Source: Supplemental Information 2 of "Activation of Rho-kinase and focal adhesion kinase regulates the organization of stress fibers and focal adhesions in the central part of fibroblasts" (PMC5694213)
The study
The author uses cultured mouse fibroblasts lacking focal adhesion kinase (FAK−/−, from an embryo null for both FAK and p53) to ask how FAK and Rho-kinase relate to stress fibers and focal adhesions, by blocking and then restoring Rho-kinase activity and by introducing tagged FAK constructs.

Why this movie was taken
It follows actin in a FAK−/− fibroblast transfected with GFP-actin (shown in grey; brighter means more labelled actin near the glass). Cells were treated with the Rho-kinase inhibitor Y-27632 (10 µM) for 1 h, then washed with fresh medium so that Rho-kinase could become active again. Single panel, time-lapse by total internal reflection fluorescence microscopy (TIRFM), which images only the part of the cell close to the substrate. The matching figure covers 0 to 91 min, with 0 min the inhibitor-treated state; the movie's own frame interval, exact time span and scale are not given, and no clock is printed in the frames shown.

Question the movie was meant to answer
What happens to the actin filaments, in particular in the central part of a cell without FAK, when Rho-kinase is reactivated?

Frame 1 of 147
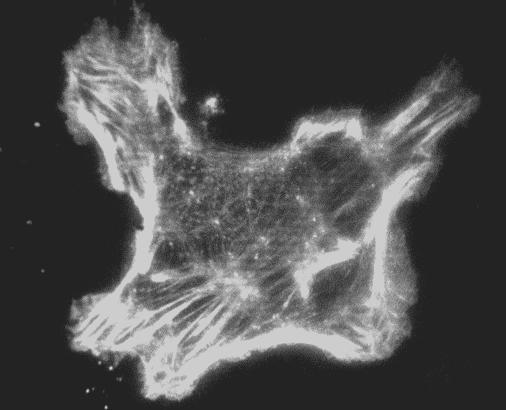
This fibroblast builds contractile stress fibers from actin and myosin II and anchors their ends to the substrate at focal adhesions, which carry the tension to the matrix. Rho-kinase normally keeps that tension up by promoting phosphorylation of the myosin light chain, directly and by inhibiting myosin phosphatase; through LIM kinase it also protects filaments from cofilin. FAK, absent here, helps adhesions signal and turn over. Washing out Y-27632 restores Rho-kinase activity, so the experiment asks whether a cell without FAK can rebuild actin bundles, above all in its center.

This frame is not the 0 min state. The paper's high-power view of the same cell carries a clock, one frame per minute, and its 0 min is frame 56 here, so this frame comes before washout. The cell is probably already in inhibitor, though when the drug was added is not shown. The center holds only a faint, fine meshwork with scattered actin puncta and few long cables, while thick bundles persist along the concave edges and shorter parallel bundles fan into the corners. In other cells, myosin light chain kinase sustains peripheral fibers when Rho-kinase is blocked, whereas central ones lean more on the Rho pathway [PMC7415145]. The concave edges suggest that some tension survives between adhesive corners. One thick, branched bundle lies inside the cell near one side, so the interior is not wholly cleared. Adhesions are unlabelled, so anchorage is inferred from where bundles end.

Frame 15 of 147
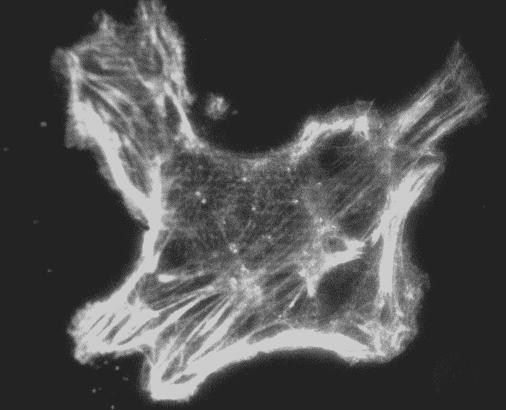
The cell is spreading and thinning its bundles rather than regaining tension, as expected while Rho-kinase is still blocked; this interval lies well before 0 min. Its outline grows by about 4% as the long protrusion between the upper margin and the lateral edge extends and ruffled margins push forward at other corners, probably by Arp2/3-driven assembly that weak contractility no longer holds back. The broad lower edge cable narrows by about 15%, and the thick interior bundle thins and opens beside a small actin loop, so myosin-held actin is being lost or loosened.

The cell still keeps tension along its edges. In the protrusion with the longest side bundle, the diffuse actin haze thins and separate cables stand out; the thick bundle along its outer margin extends toward the body and joins the lateral bundle, making a nearly continuous edge cable. The concave margin between the two upper protrusions deepens slightly. Myosin light chain kinase could sustain this, but myosin activity is inferred, not imaged.

The center remains fine meshwork and puncta, and its upper part dims by about a fifth. The parallel filaments of the lower center do not become more aligned, so no central stress fibers are forming.

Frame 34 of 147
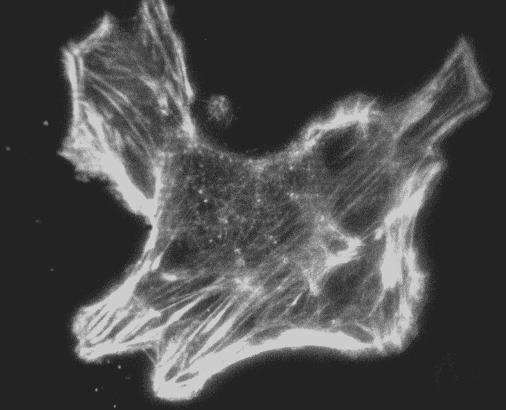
The cell keeps spreading under the inhibitor while it tidies its margins, with soft actin fringes giving way to thin cables. The two long upper protrusions lose much of their fuzzy edge, and straight bundles outline their sides and inward-curving tips, so some tension, perhaps held by myosin light chain kinase, still pulls cortical actin between adhesive corners. Part of this sharpening appears abruptly and could be a focus change, but the altered edge shapes are real.

Protrusion continues beside these cables. The lateral margin advances steadily and the long protrusion lengthens, while beside the thick outer bundle of the upper fan-shaped protrusion a ragged actin-rich fringe spreads outward, probably Arp2/3-driven, as the bundle's upper part splits into strands. The whole outline gains about 2%, which argues against net contraction.

In the center, fine parallel filaments are somewhat more aligned in the lower half, yet puncta and meshwork still dominate. The thick interior bundle thins further, perhaps because its actin is disassembling or leaving the TIRF zone; either would fit weak Rho-kinase activity. Central stress fibers have not returned.

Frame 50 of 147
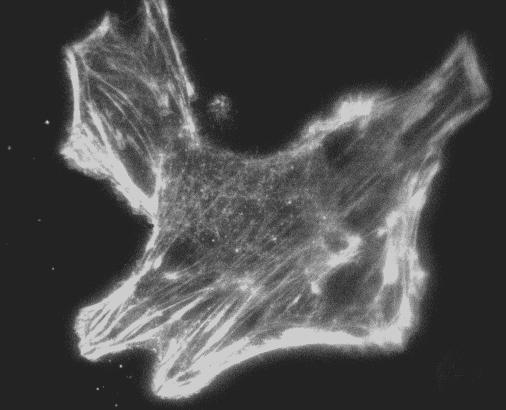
The cell is starting to organize actin in its center before Rho-kinase is restored: fine filaments in the lower half of the central region align into longer parallel strands, running from the thick fan bundles of the lower corners toward the interior actin loop. Fewer puncta stand out among them. They share the fan's axis, so residual myosin activity, perhaps through myosin light chain kinase, probably draws the loose meshwork along lines between anchored corners; passive stretching as the cell spreads, or fresh assembly on puncta, is also possible. A focus shift sharpens this side and blurs the opposite protrusion, so the gain may be partly optical, but alignment rose before that shift. The strands remain thin, and the upper center is still meshwork.

The margin has stopped advancing in most places. Beside the broad lower edge cable, the ragged corner becomes denser and more angular without moving inward, so it is gathering actin rather than retracting. The interior loop persists while its lower arm shrinks to a compact spot, so that bundle is still being dismantled, though unevenly.

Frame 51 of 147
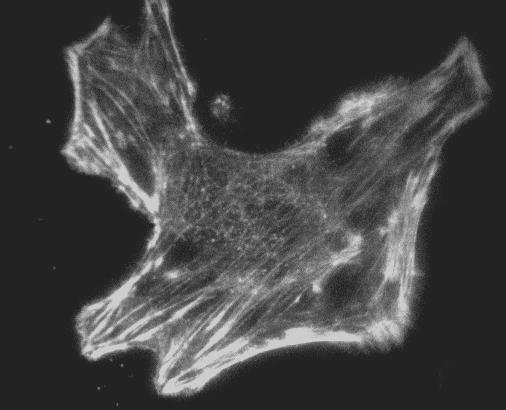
The cell changes far more here than in any ordinary step, so some time is probably missing before this frame rather than one fast event being caught. Beside the thick lateral bundle, a small actin-rich bulge is gone, leaving a smoother, gently inward-curved edge lined by parallel cables, and at the next corner the solid actin band gives way to a softer, ribbed patch, perhaps a ruffle or bundles splaying near their anchorage. That corner sits slightly farther in. The lower edge cable looks about a quarter thinner, and the interior bundle loses much of its bright area. Further loss of bundled actin would fit continued Rho-kinase inhibition, since 0 min has not been reached, while the inward-drawn edges show that some tension remains.

Along the concave upper margin, the thick actin patch thins and its fringe looks more ragged, but the edge does not clearly advance.

The whole field dims and sharpens at once, so thinner-looking bundles and fainter puncta need not mean lost actin; the changed edge shapes are more reliable. The fine parallel strands in the lower center persist, supporting real alignment, while the upper center remains meshwork.

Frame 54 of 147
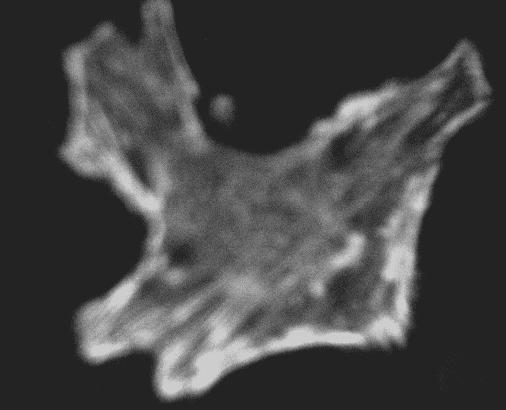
The cell keeps its central actin aligned while still in the inhibitor-treated state. Before focus is lost, fine parallel strands along the axis of the lower fan become slightly more distinct and reach a little farther up into the meshwork, where fewer puncta stand out. This strengthens the earlier case for real central alignment, and because it precedes 0 min, it probably reflects residual tension between anchored corners rather than restored Rho-kinase activity. The strands are still much thinner than the edge cables, and the uppermost center remains a mesh, so mature central stress fibers have not formed.

The sudden disappearance of fine filaments in the current frame is defocus, not disassembly: the cell outline, edge cables and interior actin loop all keep their positions, and even the separate fragment outside the cell blurs. Handling of the dish, such as a medium change, could cause it. A collapse of tension would be expected to relax the concave margins, yet they hold their curvature, so the corners probably remain anchored and under load.

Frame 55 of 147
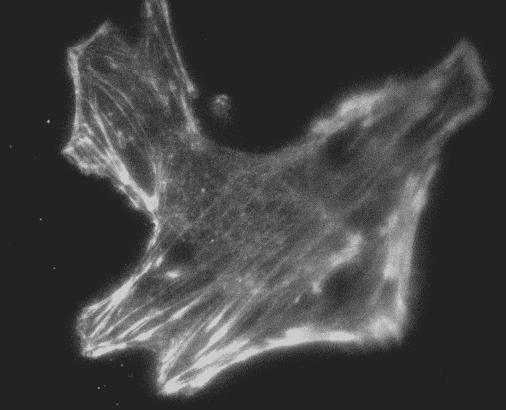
The cell has kept its actin network intact through the blurred moment. As focus returns, mainly on the side with the upper fan-shaped protrusion and the lower fan, the fan cables and fine central filaments reappear in place within one frame. That is too fast and complete for reassembly, so it supports defocus rather than disassembly in the previous frame.

Thin, nearly parallel filaments run from the lower fan well into the center, as aligned as before the blur, and a few faint ones cross the mesh toward the concave upper margin. They share the axis between opposite corners, as expected if loose actin lies along tension lines. This is the last frame before 0 min, so the cell has this alignment while still in the inhibitor-treated state: fine, oriented filaments in the center do not require restored Rho-kinase. They remain far thinner than the edge cables, with meshwork between them, so these are not mature stress fibers. The opposite side is still blurred, so the softer interior loop and lateral bundle do not show actin loss.

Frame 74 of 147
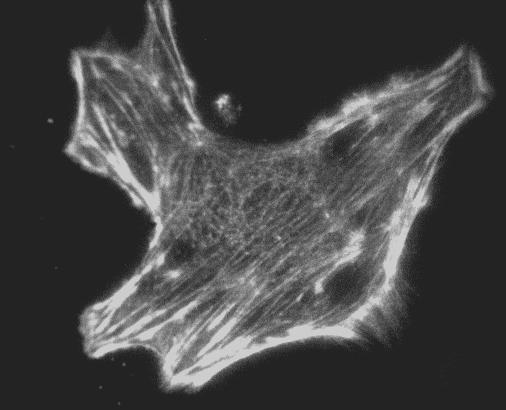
The cell now reverses from spreading to contracting, as expected when washout lets Rho-kinase raise myosin activity again; this frame is 18 min on the matching clock. Margins that held or advanced under the inhibitor now move inward steadily: the lateral edge, both lower corners and the upper fan-shaped protrusion, whose tip draws back leaving faint traces. The corner between the lateral and lower edge cables withdraws most, leaving thin fibers radiating outward from it. These look like retraction fibers, membrane tethers still stuck to the substrate, so that corner's main anchorage has probably slipped or released while small attachments hold. The two edge cables swing inward and join in one curved arc, and the lateral cable's strands close up into a denser bundle, as expected if myosin is zippering them.

The aligned central strands sharpen: parallel filaments run from the lower fan past the interior loop toward the opposite protrusion, and their alignment increases beyond what the inhibited cell had. The upper center remains a reticular mesh, so the response is still regional. The concave upper margin bulges slightly outward rather than deepening, so retraction is not uniform, and the earlier inference that the corners stay anchored no longer holds for all of them.

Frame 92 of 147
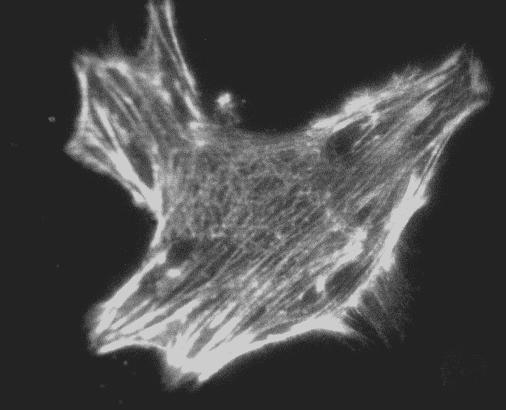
The cell is now contracting at several corners at once while its lower center fills with denser parallel actin, 36 min into the recovery. At the corner that had slipped, the joined edge cables move farther inward and the retraction fibers lengthen and separate, so the membrane keeps peeling back from small remaining attachments. The two lower fan corners also draw in, leaving faint residue, and their bundles crowd together, as expected if myosin shortens them faster than the adhesions hold.

Between this fan and the interior loop, the aligned strands become more continuous and look thicker, probably as myosin merges neighboring filaments. The whole cell brightens and its focus softens, so brightness and apparent width do not prove new actin; the closer packing and straighter alignment are better evidence. The upper center stays a reticular mesh despite this contraction, and the concave upper margin bulges farther outward. Without FAK, this cell is therefore strengthening the aligned filaments it already had at washout, but still only regionally; no FAK-positive cell is shown here for comparison.

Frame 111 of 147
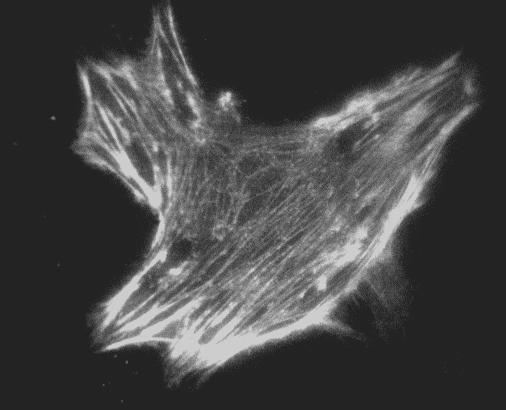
The cell is now converting its upper central mesh, the last holdout, into aligned actin. The reticulum coarsens and opens larger gaps, while filaments gather into three sets: long diagonal strands from the lower fan, steeper strands beside the inward-curved side margin, and thin cables along the concave upper margin. Each set runs roughly between corners or parallel to a nearby edge, so myosin is probably sweeping mesh filaments into bundles along local tension lines. Sharper focus early on helps reveal them, but the reorganization continues afterward. A small actin knot left in the mesh may be a contracted cluster.

Contraction also continues at the periphery. The slipped corner draws farther in, leaving a dark gap before the residual retraction fibers, and its edge arc closes on the interior loop, narrowing the enclosed space. The long protrusion's tip retreats slightly. The upper margin still bulges outward, though now with cables along it. Central bundling is therefore no longer confined to the lower half, although these fibers remain thinner than the edge cables.

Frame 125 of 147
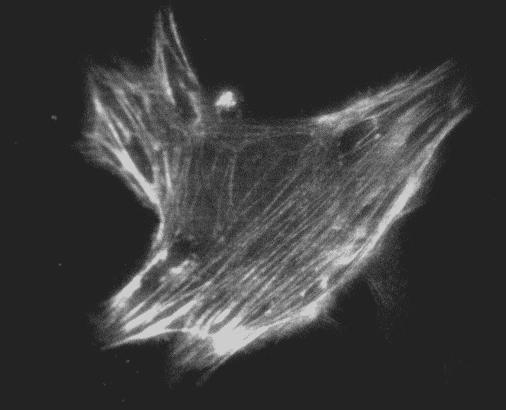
The cell is now resolving its upper central mesh into discrete cables. The reticular loops gradually disappear and the small actin knot dwindles, leaving dark gaps crossed by a few straight strands. One steep strand meets the cables along the concave upper margin at an angled junction, as expected if the filaments share tension. In the lower center, the diagonal fibers become straighter and more continuous, running toward the long protrusion. Myosin is probably merging mesh filaments into bundles; severing or loss of untensed actin could also clear the gaps. Later dimming cannot explain the new geometry.

Contraction meanwhile pulls in the long protrusion's tip steadily. The upper fan's outer corner and the spike at the slipped corner retreat mostly late, suggesting adhesions that yield after holding. Earlier retraction fibers fade, perhaps detaching. The thick actin beside the lateral edge thins as well, so central organization progresses while some of the older peripheral actin is remodeled. Without FAK, the cell can therefore rebuild aligned fibers across most of its center.

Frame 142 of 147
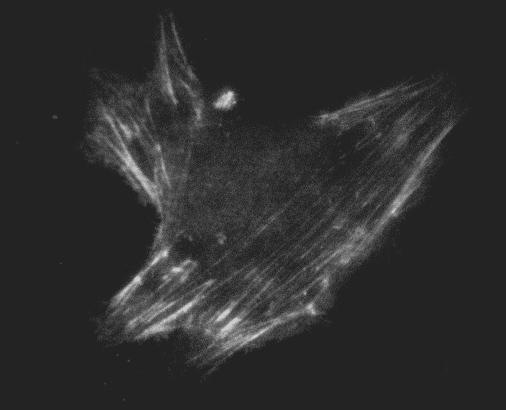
The cell is now losing the cables it had drawn out of its upper central mesh, so that step was transient. The steep strand straightens as its upper end slides along the concave margin toward the long protrusion, then fades at about 82 min. The margin's cables thin to one straight line and later vanish, leaving diffuse actin without resolved filaments. The whole cell loses more than half of its signal, but the fragment outside it stays nearly as bright, so bleaching or a lamp change is an unlikely cause: actin near the glass is probably disassembling, or the cell is lifting from the TIRF zone as it contracts. Reactivated myosin probably swept weakly anchored filaments aside before they were lost.

The lower diagonal fibers persist, though fewer reach the upper center, perhaps because they end at stronger corner adhesions. Contraction continues: the long protrusion's tip and the lower fan's outer tip draw in, and the slipped corner's last thin tether shortens and fades. My earlier conclusion that aligned fibers span most of the center was therefore too strong: without FAK, the bundles that remain are mainly in the lower center and periphery.

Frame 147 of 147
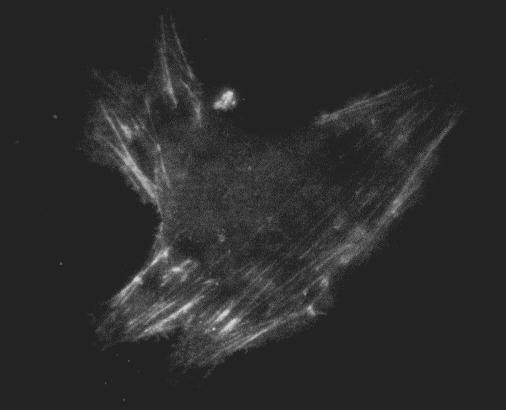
The cell is still losing aligned actin from its center, now including the longest of the lower diagonal fibers. The fine strand that ran from the lower fan into the upper center fades stepwise until it can no longer be followed, and the faint strand beside the inward-curved side margin also disappears. The fragment outside the cell stays bright and sharp, so bleaching or defocus alone is an unlikely cause. These thin bundles have probably disassembled, lost their anchorage or lifted out of the TIRF zone. My earlier statement that the lower diagonal fibers persist therefore holds only for the shorter ones near the fan and lateral edge.

Between the lower fan's two corners, a faint ragged actin fringe spreads past the bundle ends while the bundles themselves dim, probably a small branched-actin protrusion refilling a space the contracting cell had left, so contraction no longer dominates there. The edge cables hold their positions. In this FAK-null cell, restoring Rho-kinase activity drives contraction and strengthens central alignment for about an hour, but at 91 min the movie ends without thick, lasting stress fibers across the center.

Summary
Fibroblasts tension actin with myosin II, which Rho-kinase promotes, and hold that tension through adhesions. Neither myosin nor adhesions are labelled here, so their roles are inferred. The clock of the matching high-power view of this cell gives the time: 0 min, the inhibitor-treated state, is frame 56, and frame 147 is 91 min, at one frame per minute. Frames 1–55 come before washout and have no clock; a break probably precedes frame 51.

Before washout, the FAK-null cell spreads slightly (about 8% in area, frames 1–50), thins its lower edge cable and interior bundle, and keeps edge tension, probably through myosin light chain kinase. Its center is meshwork with puncta, but fine parallel filaments already align in the lower center (34–55); the filament loss at frame 54 was defocus. After 0 min the cell reverses and contracts: by 18–36 min (frames 74–92) corners pull in, one leaving retraction fibers, and the lower strands pack closer. The upper mesh gathers into thin cables by 55–69 min (111–125). These are then lost (to 86 min, 142), and the longest lower strands follow by 91 min (147). The cell ends about a third smaller in outline, though dim edges exaggerate this, with short fan bundles and edge cables around a center of mostly diffuse actin.

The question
Reactivating Rho-kinase contracts this FAK-null cell and reorganizes its central actin, but does not leave thick, lasting central stress fibers. At 0 min the lower center already has fine aligned filaments; alignment there rises until about 50 min (frame 105), while the upper mesh becomes thin cables, most aligned near 66 min (122). All stay thinner than the edge cables and are mostly gone from the upper center by 86–91 min, while bundles remain in the periphery and near the lower fan.

The movie answers what happens in this cell fairly clearly, but only partly settles FAK's role: it shows one cell, no FAK-positive control, and no adhesions. Focus shifts limit judgments of filament thickness. The late dimming spares the fragment outside the cell, so it is probably actin loss or lifting from the TIRF zone rather than bleaching.

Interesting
1. Central filaments align, then vanish (frames 111–147, 55–91 min). Central adhesions may be too few or weak without FAK to hold bundles under tension. The alignment is fairly certain; the loss is likely but could include lifting from the TIRF zone, and the cause is a guess. Test: image paxillin and myosin light chain with actin, add confocal sections, and re-express FAK.

2. The corner between the lateral and lower edge cables barely moves for 50 frames before washout, then retreats steadily (56–111) while others retreat less. Corner adhesions may differ in strength, and the cell's shape may decide which fails. The retraction and its timing are certain; the cause is not. Test: traction force microscopy with labelled adhesions, on patterned substrates.

3. Fine filaments align in the lower center before washout (34–55). Residual myosin light chain kinase activity, or stretching by spreading, could orient them without Rho-kinase. The alignment is fairly certain; the cause is speculative, and when the inhibitor was added is not shown. Test: add ML-7 to the Y-27632 incubation, or blebbistatin, and image phosphorylated myosin light chain.

